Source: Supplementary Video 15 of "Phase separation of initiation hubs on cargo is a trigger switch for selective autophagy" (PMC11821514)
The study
The authors examine how selective autophagy is started on its cargo, in budding yeast and human cells. Part of the work concerns Atg11, a yeast scaffold protein that binds autophagy receptors, and its physical behaviour as a purified protein.

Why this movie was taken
It is one of three example time-lapses of purified protein, with no cells in view. Yeast Atg11 carrying a StrepII-GFP tag was purified from Sf9 insect cells, diluted in buffer with 150 mM NaCl (dilutions used were between 0.005 and 2 µM; the one in this movie is not given), kept at room temperature for 20 min, placed in a chamber slide and filmed by fluorescence microscopy. There is a single panel in greyscale; bright signal is GFP-Atg11. The methods give one image every 10 s for 60 min; this file has 134 frames, so it may be a cropped part, and its exact time span is unsure. No clock or scale bar is visible in the frames shown.

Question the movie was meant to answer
How do the GFP-Atg11 bodies in the solution behave over time?

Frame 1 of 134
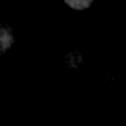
Atg11 is the scaffold of selective autophagy in budding yeast. In other work, this long, coiled-coil-rich protein self-associates, binds cargo receptors such as Atg19 through its C-terminal region, and recruits Atg1 kinase and Atg9 vesicles, so that autophagosome formation starts at the cargo [PMC8805157]. A protein with many weak contacts with itself and its partners could condense, and here GFP-Atg11 is tested alone, without receptors, cargo, membrane or cell. The movie asks whether its assemblies behave as liquids, which would fuse and relax into spheres, or as gels or solid aggregates, which would touch and keep their shapes.

After the 20 min incubation, Atg11 has already gathered into separate bodies, so their first assembly is not captured. The most sharply outlined one has a smoothly curved border and fairly even GFP signal, as expected if surface tension rounds a droplet, although more than half of it probably lies outside the field. A second, also cut off by the field edge, has a more ragged outline that fades outward from a bright centre, and a third is faint and patchy; they may be irregular assemblies, or droplets lying above or below the focal plane. The solution between them is dark, consistent with Atg11 being concentrated in the bodies, though the display contrast could hide dilute protein. Shape alone cannot establish fluidity; an encounter between bodies would be the stronger test.

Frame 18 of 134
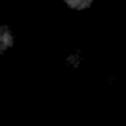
The Atg11 bodies hold their places and sizes over this interval, about three minutes if frames are 10 s apart, and none touches another, so their fluidity remains untested. The lack of drift suggests that they have settled on or stuck to the chamber floor, or are too large to diffuse visibly in this time. None steadily grows, shrinks or brightens, so any exchange of Atg11 with the solution is probably close to balanced, though a slow change could be missed.

The ragged edge of the second body and the patches in the faint one rearrange from frame to frame without a trend. A solid clump would keep its own outline, so this weakens the earlier suggestion of irregular assemblies: the raggedness is more likely noise in dim, out-of-focus signal, and cannot be read as internal flow. A still fainter patch beyond them flickers near the detection limit and may be another out-of-focus body.

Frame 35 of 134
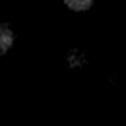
The Atg11 bodies remain separate, with no contact, so the test of fluidity has still not come, but the scene is no longer quite steady. Over roughly the last eight frames the faint, patchy body brightens to well above its earlier level, and the second body gains about a tenth. Both keep their places and neither clearly grows. The shared rise could come from out-of-focus light of other Atg11 approaching from above or below, or from the faint body itself moving toward the focal plane; uptake of protein from solution is less likely, because the first, sharply outlined body does not brighten with them. If frames are 10 s apart, the bodies have persisted for nearly six minutes, so they do not readily dissolve at this dilution, but a liquid droplet and a gel would both persist when left alone.

The first body shifts slightly: its curved border reaches further into view by about one twentieth of its width, while its signal becomes a little weaker. That favours slow drift over growth, so it is probably not firmly stuck to the chamber floor, and an encounter remains possible.

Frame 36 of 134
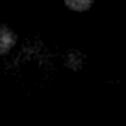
A diffuse haze of Atg11 signal has appeared in one frame step, about 10 s, in the previously dark solution between the second body and the faint, patchy one. The likeliest source is another Atg11 body drifting or sinking toward the focal plane, probably from above, because an out-of-focus droplet spreads its light into a broad, dim, edgeless patch. Both bodies beside the haze brighten by about a quarter in the same step, adding to the slower rise of the preceding frames, while the first body, farther away, does not. The approach was therefore probably under way before the haze crossed the display threshold.

Fresh condensation is less likely, since it would be expected to start as small foci that grow. Shedding from the second body is also poorly supported, because that body keeps its bright core and gains signal. A brief fluctuation in background is hard to square with the build-up, though the haze itself is seen in only one frame so far. If it sharpens and brightens, a mobile body is arriving, and it could provide the encounter needed to test fluidity. No contact or fusion can be seen yet.

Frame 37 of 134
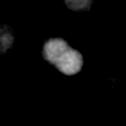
Two rounded Atg11 bodies of similar size are now in contact, giving the first possible test of fluidity. Within one frame step, a bright two-lobed assembly has replaced the haze and covers most of the place held by the faint, patchy body. This supports a mobile body arriving from outside the focal plane, and makes a background fluctuation unlikely. The second body falls back to its brightness before the approach and the first barely changes, as expected if the extra light came from the newcomer and not from a general focus or display change. Condensation from solution is also a poor explanation, since it would have to build two large bodies in about 10 s.

The joined body is already only about 1.6 to 1.7 times as long as wide, and its waist is nearly as broad as its lobes; two equal spheres that had just touched side by side would be twice as long as wide, with a narrow neck. Either the two arrived already partly merged, or the arriving droplet met the faint body and one lobe lies partly over the other. The first contact was not recorded. The lobe over the faint body's place is slightly brighter. Stuck gel bodies overlapping in depth could look similar, and the faint seam cannot settle this. If Atg11 is liquid, surface tension should fill the waist and round the pair.

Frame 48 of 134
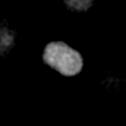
The joined Atg11 bodies are probably coalescing, but slowly: after eleven frames (just under two minutes at 10 s each) they still form a stubby two-lobed body. The waist has widened modestly, and one flank is now nearly straight while the other keeps a shallow notch. The seam, still distinct at frame 41, is less continuous afterward, and the two lobes now have more similar GFP signal. The overall length has fallen only slightly, close to the variation between frames.

Surface tension would draw protein into the narrow neck, while the many Atg11-Atg11 contacts would resist flow and make the droplet viscous. A partly gelled body could also stall at this stage, and tilting or a focus change could soften the waist. Because both lobes carry the same GFP-Atg11, the fading seam does not demonstrate mixing. Continued rounding would favour a viscous liquid; a lasting notch would favour gel-like arrest. The neighbouring bodies show no clear change.

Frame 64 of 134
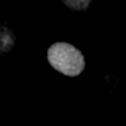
The two Atg11 bodies are relaxing into one, as a viscous liquid would: the remaining notch grew shallower and was almost gone by about eight frames into this interval, and the two-lobed body is now a stubby oval, with its length falling from about 1.5 to 1.37 times its width. It has become shorter along its length and broader across the old waist. Surface tension is probably driving Atg11 into the neck to reduce the exposed surface, and this weakens the gel-like arrest I left open. Tilting could shorten the outline, but would not so easily fill both flanks and broaden the middle.

Rounding is incomplete about four and a half minutes after the pair came into view, if frames are 10 s apart. Slow rounding suggests a viscous or partly elastic condensate, since relaxation time rises with viscosity and droplet size and falls with surface tension. The half that was brighter at first is now the dimmer one, by about 14%. Mixing could even out a difference but not reverse it, so that half has more likely tilted or sunk away from the focal plane, or bleached faster. The merged body also begins to shift away from the second body. The first body, cut off by the field edge, fades by nearly a fifth, while the second changes little, so bleaching alone does not explain the dimming.

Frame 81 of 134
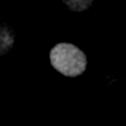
The merged Atg11 droplet keeps relaxing toward a sphere, but more slowly. The dent left on one flank is hard to make out after the first few frames, and after that the oval only gradually becomes shorter and blunter. It is still about a quarter longer than wide, with one flattened flank, about seven minutes after the pair came into view, if frames are 10 s apart. Slowing is expected of a viscous liquid, because the driving force from surface tension fades as curvature evens out. Continued rounding argues further against early arrest, although a partly elastic network or adhesion to the glass could still leave it permanently oval.

The droplet goes on shifting slowly away from the second body while its neighbours show no matching movement, so it is probably not firmly pinned to the floor. Its GFP signal is a little dimmer overall, more likely from bleaching, height or focus than from loss of Atg11, since its projected area holds. The half that was brighter when the pair arrived stays about 15% dimmer than the other, with no trend toward evening out. The shifting speckle inside is near noise, so internal mixing is still untested.

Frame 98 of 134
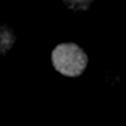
The merged Atg11 droplet is now closer to round, about ten minutes after the pair came into view if frames are 10 s apart. The oval keeps shortening along its old axis and is now about 16% longer than wide, against about 26% at the start of this interval, and the flank that was flattened now curves outward a little more. The change is gradual, as expected late in relaxation, when little curvature difference is left to drive flow. Continued progress weakens the idea that an elastic network or adhesion has fixed the droplet as an oval, although a slight long axis remains. Overall, the behaviour fits a very viscous liquid better than a solid aggregate, but shape alone cannot exclude some elasticity.

The droplet's GFP signal fades slightly, and the neighbouring body cut off by the field edge beyond it also looks dimmer, which favours bleaching or a focus change over loss of Atg11 from the merged droplet. Bright specks and small edge dents near the end do not persist between frames, so they are not evidence of internal structure or mixing.

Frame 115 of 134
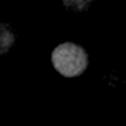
The merged Atg11 droplet has nearly stopped relaxing: about thirteen minutes after the pair came into view, if frames are 10 s apart, its outline is close to circular but still about 11% longer than wide along the old axis, down from about 16%. That remnant is small but larger than the frame-to-frame variation in its shape. With curvature almost even, surface tension has little left to drive, so change over this interval is small and most of it comes early. The loss of nearly all the two-lobed shape argues against a network that permanently remembers its form, though a slowly yielding viscoelastic material could also end this way, and the view does not show whether the droplet is flattened against the glass.

The droplet keeps its position and projected size, so it shows no clear net gain or loss of Atg11. Its mean diameter is about 1.3 times that of each starting lobe, close to the 1.26 expected if two equal spheres pool their volume. One side remains about a tenth dimmer, probably from height or focus, while the changing speckle still says nothing about mixing. The neighbours stay apart and unchanged, so this remains a single fusion event.

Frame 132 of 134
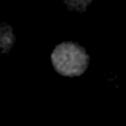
The merged Atg11 droplet has reached a steady, nearly round shape and holds it about sixteen minutes after the pair came into view, if frames are 10 s apart. Its size and position do not change clearly, and small irregularities along its border come and go between frames, but a slight elongation near the old axis, about a tenth, persists without shrinking further over this interval. A purely viscous droplet should keep rounding, although the change expected in this time is only a few percent. The remnant may therefore be the slow end of relaxation, or a little elasticity or adhesion to the glass. Nothing suggests that the droplet is dissolving or returning to two lobes.

The droplet's GFP signal fades slightly while its projected size holds, so bleaching or slight defocus is more likely than loss of Atg11. The coarser speckle inside probably reflects noise in this weaker signal, not hardening or internal structure.

Purified Atg11 therefore behaves here like a slow, viscous or viscoelastic liquid without receptors or cargo. This is one fusion event, however, and molecular exchange and mixing remain untested. In cells, such fluidity might let Atg11 gather and rearrange on cargo, but this movie cannot show that.

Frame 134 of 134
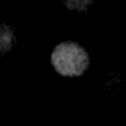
The merged Atg11 droplet does not visibly change over these last two frame steps: it stays nearly round, with a slight long axis, at the same size and place, about sixteen minutes after the pair came into view if frames are 10 s apart. A droplet whose surface tension has nearly evened out its curvature has little force left to reshape it, so this stillness fits the late end of relaxation, although two steps are too short to exclude very slow change or later hardening, and the remaining slight oval could also be held by some elasticity or by the glass.

The bright and dark patches inside the droplet differ in every frame, which supports reading them as noise in a dim signal, not as flow or internal structure. The neighbouring bodies remain separate and do not dissolve. The movie therefore ends with one slow fusion carried through to a nearly round droplet, as expected of a viscous liquid. Photobleaching recovery, or fusion of droplets carrying two different labels, would be needed to show whether Atg11 molecules move and mix inside.

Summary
Purified GFP-Atg11 held itself in dense bodies in dilute buffer, without receptors, cargo or membrane, probably through many weak contacts between Atg11 molecules. Times assume 10 s per frame. For the first six minutes the bodies stayed apart, neither dissolving nor clearly growing. From about frame 29 the faint body, and a few frames later the second, brightened. A diffuse haze appeared beside them at frame 36, and by frame 37 two rounded bodies of similar size were joined. At least one had probably drifted in from outside the focal plane. The first contact was not recorded, and the pair was already only about 1.65 times as long as wide, so it may have begun merging before it came into view, or its lobes may have overlapped in depth.

The pair then relaxed as a viscous droplet would, with surface tension probably drawing protein into the neck. The waist and seam were fading two minutes after the pair came into view (frame 48, length about 1.5 times width). It was a stubby oval at four and a half minutes (frame 64, 1.37), rounder at ten (frame 98, 1.16) and nearly round at thirteen (frame 115, 1.11). It then kept that slight elongation to the end, at about sixteen minutes. Its projected area hardly changed, and the final diameter is about that expected for two equal lobes pooling their volume. The remaining neighbours stayed separate.

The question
The GFP-Atg11 bodies persist and, when two are joined, coalesce slowly into one nearly round droplet. This is viscous, liquid-like behaviour. The movie answers the question partly: shape relaxation is clear from frame 37 (two lobes) through 48, 64 and 98 to 115–134, and it argues against rigid aggregates that touch and keep their shapes. It shows only one fusion, however, and misses the first contact. The last tenth of elongation did not visibly relax, so a viscoelastic material, or a droplet held by the glass, could look similar. Mixing cannot be seen because both partners carry the same label. Frames 1–35 show persistence, which does not distinguish a liquid from a gel.

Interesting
1. Atg11 droplets relax over minutes: the excess elongation falls to about a third in roughly 42 frames, or seven minutes. Four other kinds of condensate, compared at 3 µm radius, fused in about 0.03 to 1.8 s [PMC8514506]. Atg11 is therefore probably hundreds of times slower or more, unless these droplets are very large; there is no scale bar. High viscosity relative to surface tension is the simple reading, but the same study shows that fusion time alone is unreliable when droplets are viscoelastic. Fusion time against droplet size, with salt and droplet age varied and viscosity measured directly, would separate the two.

2. The neighbouring bodies do not visibly shrink while others grow, so Atg11 droplets may coarsen mainly by collision, with little exchange through the solution. Confidence is low, because most are cut off or out of focus, and one fades by about 40% over the movie while the other does not, so brightness cannot stand for amount. Volumes tracked in three dimensions, plus photobleaching of whole droplets, would test this.

3. The half of the merged droplet that was brighter at first became the dimmer half and stayed so. Mixing can even out a difference but not reverse it, so tilt, height or uneven bleaching is the likelier cause here. In two companion movies (Supplementary Videos 13 and 14), however, a brighter droplet joins a dimmer one and the contrast lasts for tens of frames, which could mean that Atg11 mixes slowly. This is a guess, because height differences could also do it. Fusing droplets with two different labels, or bleaching half of one, would decide.

